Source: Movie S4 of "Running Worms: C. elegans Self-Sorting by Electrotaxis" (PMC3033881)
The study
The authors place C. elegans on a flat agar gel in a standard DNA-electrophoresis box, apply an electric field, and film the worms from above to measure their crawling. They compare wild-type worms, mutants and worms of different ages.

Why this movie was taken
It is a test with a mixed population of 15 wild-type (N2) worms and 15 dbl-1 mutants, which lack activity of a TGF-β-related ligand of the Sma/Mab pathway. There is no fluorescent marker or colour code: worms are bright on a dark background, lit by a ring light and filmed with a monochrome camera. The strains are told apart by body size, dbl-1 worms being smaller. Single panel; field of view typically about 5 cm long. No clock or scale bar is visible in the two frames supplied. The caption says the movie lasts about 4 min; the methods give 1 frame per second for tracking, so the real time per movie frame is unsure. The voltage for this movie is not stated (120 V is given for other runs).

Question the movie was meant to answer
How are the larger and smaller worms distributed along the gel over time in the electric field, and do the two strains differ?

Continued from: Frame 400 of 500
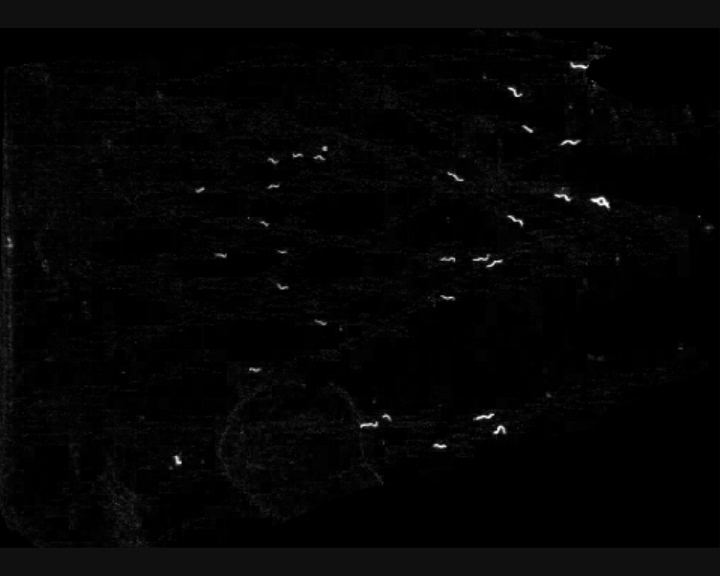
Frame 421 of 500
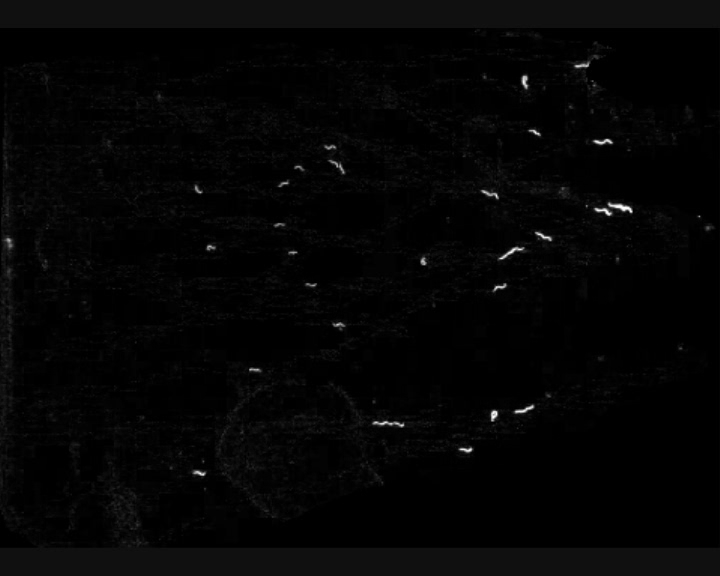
Reorientations and contacts now break up runs in both groups, while uninterrupted worms keep the shared heading. One mid-band worm curls and slips back by more than a body length, ending in a tight coil, so it falls out of the leading group. The lower worm in a U does not complete one turn and leave: it stretches crosswise, balls up, opens and coils again while its follower runs past. Repeated switching between motor states fits better than the single omega turn I expected.

Most free leaders gain about one and a half to two lengths, and moving trailing worms roughly one to three. Similar progress per length supports smaller steps in the probable dbl-1 worms. The mid-band worm of intermediate length gains about three lengths, outpacing longer neighbours.

Contacts shape order too. The looped front pair flattens side by side, and its faster follower catches up. Behind them, two longer worms slide end to end and then overlap, advancing at about half the pace of free leaders. The uppermost leader stays at the gel boundary, strengthening the case for obstruction.

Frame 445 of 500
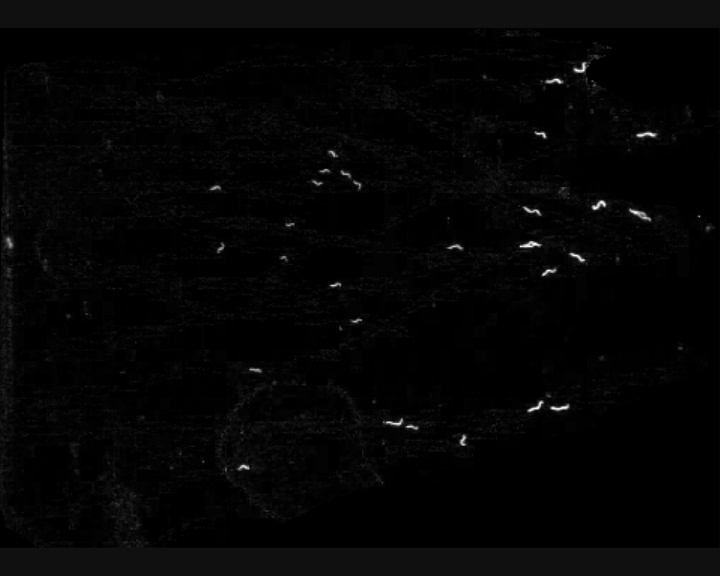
The worms keep recovering the shared heading after interruptions, so turning delays them without abolishing the directional response. The coiled mid-band worm opens, curls once more, then runs about two lengths along the gel; the lower balled worm also opens and closes up behind its leader. Sensory cues probably re-bias steering once the forward motor state returns. Meanwhile another lower worm coils and ends crosswise.

At the gel boundary, the uppermost leader withdraws, folds into a tight U and returns, so obstruction probably provokes escape-like turns while the cue draws it back. Among the front three, contact ends in a loop; one worm drops behind and two move on together.

The size gap persists with exceptions: several trailing, probably dbl-1, worms stall or gain about one length, but the lowest covers about three, as far as longer runners. Two apparently very long bodies, in the trailing cluster and lower group, separate into pairs, so contact can mimic length.

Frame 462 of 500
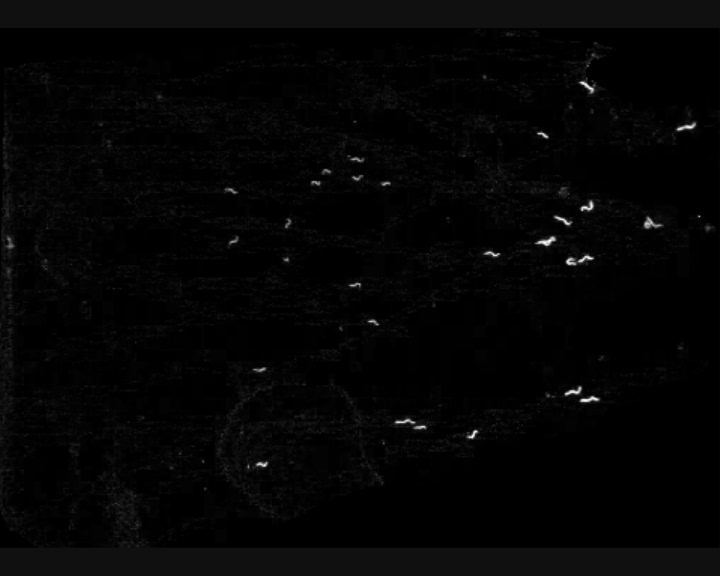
Contacts and repeated turns now stall much of the leading group, while uninterrupted worms keep the shared heading. The front pair parts only briefly: one worm balls up beside its extended partner, then they overlap again with less than one length gained. Behind them, a worm coils tightly, slips back slightly and opens as a hook, probably an omega-like reorientation. A follower runs into the worm ahead and they tangle, leaving one curled behind the other, so contact probably disrupts forward drive.

Free longer runners gain about one and a half to two lengths. Two trailing, probably dbl-1, worms also gain about two of their own lengths and several others about one and a half, but the rest stall, turn crosswise or coil. This again fits smaller steps plus interrupted runs rather than lost field sensing.

The lower crosswise worm curls and then opens closer to the axis. The uppermost leader stretches along the boundary and disappears there, so I overstated obstruction: it may have crossed the edge or simply left the light. A second worm reaches that spot.

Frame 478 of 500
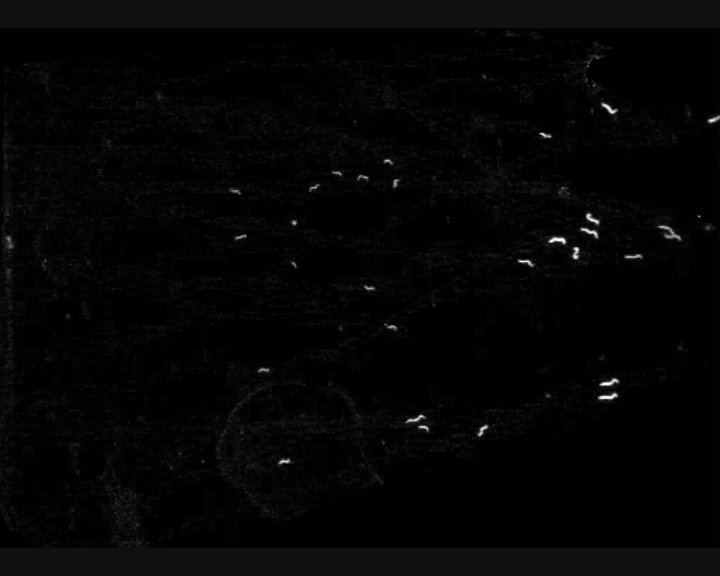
The worms that escape contact resume directed running, while repeated turning holds others in place, so run continuity again decides who advances. In the tangled middle pair, the extended worm breaks free and gains more than two lengths along the gel; its curled partner hooks, swings crosswise and stays bent with little net progress. A nearby worm also balls up and reopens repeatedly, letting a neighbour draw alongside. Probably their forward motor state keeps being interrupted, although contact may prolong it. The front pair uncrosses and ends side by side, about one length farther on.

The second boundary worm turns along the edge, then runs past it, suggesting the boundary deflects worms rather than stopping them. In the lower leading pair, the rear worm draws level.

Most trailing, probably dbl-1, worms gain at most about one length and one balls up, but one gains over two lengths and two about one and a half on the shared heading. This widens the gap through small steps and pauses, without showing lost field sensing. One long leader is now leaving the view.

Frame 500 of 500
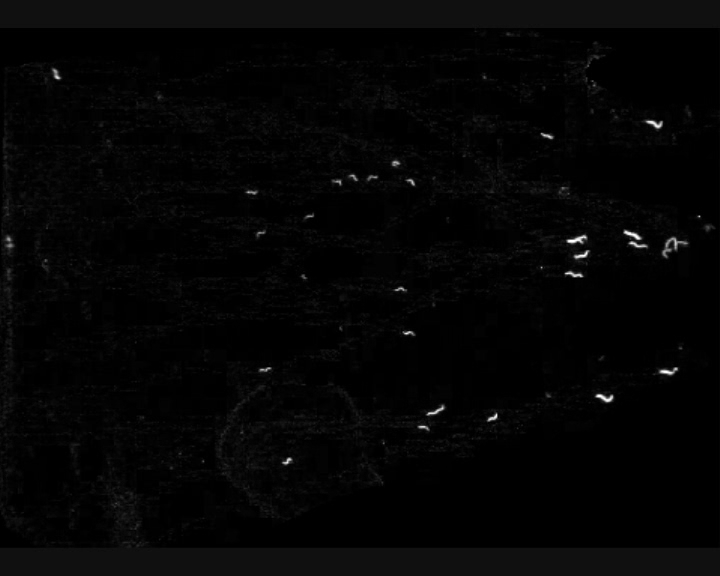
The worms finish the movie sorted mainly by size, with longer animals leading and shorter, probably dbl-1, worms trailing. Uninterrupted long runners gain about two to three lengths. Many trailing worms gain one to two of their own, one central worm about two and a half, and several stall or curl. Most moving worms keep the shared heading, so the lag fits smaller steps and interrupted runs better than lost field sensing. One short worm ahead of the trailing group and one long worm beside its lower front remain exceptions.

Motor switching and contact still set individual rank. The repeatedly coiling mid-band worm finally opens along the gel, so forward drive can recover. In the lower leading pair, one worm runs ahead by about three lengths while its partner backs up about half a length without turning around, a brief reversal. A third worm climbs into the front pair and all three tangle. A late worm emerges at the loading corner, so departure time adds to the spread. Strain remains inferred from size, and without a field-off comparison, edge dispersal cannot be fully excluded.

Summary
*C. elegans* crawls by passing dorsoventral muscle bends along its body, while sensory neurons bias steering. In other work, worms in a fixed field run toward the negative pole and suppress sharp turns; mutants implicate the AWC neurons, while ASH and ASJ are largely dispensable (PMC4801214). DBL-1 signalling sets body size.

At frame 101 most worms lay bent and without a common heading at the loading edge. From about frame 114 they opened out and ran along the gel, and by frame 149 most free worms shared a rough heading, which they kept correcting. Departures were staggered: some left after frame 200, and one late worm appeared near the end. Body lengths fall into two classes, about 15 longer worms and 16 worms two-thirds as long. Size made no difference to speed before about frame 131, but longer worms were ahead in 92% of long–short pairs at frame 183 and 99% at frame 500. The gap between the class medians grew from about 1.5 long body lengths (frame 123) to 12 (frame 500). Reversals, coils and contacts repeatedly interrupted runs, yet many worms regained the heading. Real times are unknown, so frame numbers serve as the clock.

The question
Largely answered for size. The worms spread from one narrow band (frame 101) into a mixed, advancing field, then into longer leaders and shorter trailing worms (frames 400 and 500). If short worms are dbl-1, the mutants advance more slowly but most of those moving still follow the shared heading. While running, both classes cover about 0.08 body lengths per frame; short worms also stall more, in about 27% against 10% of ten-frame periods. Smaller steps and interrupted runs fit this better than lost field sensing. Exceptions remain: one late short starter outran every long worm (frames 260–309), one short worm sits among the leaders and one long worm near the trailing group's front. Identity rests on length, starting places and departure times differ, polarity is unmarked and this run has no field-off control. A companion movie of the same study shows a worm looping and then running back after the field changes, so such gels can steer worms, but this movie alone cannot prove a strain or field effect.

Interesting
1. Worms recover the shared heading after reversals and coils (frames 359, 445, 500). The cue may re-bias steering after each turn, with turning itself perhaps random. Moderately sure. Reverse the field mid-run in this mixed population, and compare AWC-defective and ASH- or ASJ-ablated worms with the field on and off.

2. Paths converge: worms starting nearer either side tilt inward, and most leaders end closer to the midline (frame 500). This could reflect preferred crawling angles, curved field lines, or the gel's edges. Sure of the pattern, unsure of the cause. Map the field and track worms on wider, uniform gels.

3. Running short worms match long ones per body length for most of the movie, but after about frame 420 they gain only about half as many lengths, as many stall or coil. Body scaling may explain the early lag, with altered motor-state switching, fatigue or local gel conditions adding later. Moderately sure of scaling, unsure of switching. Track genotyped, fluorescently marked strains, measuring wave frequency and pauses, and include dbl-1 worms rescued in body size and other small mutants.

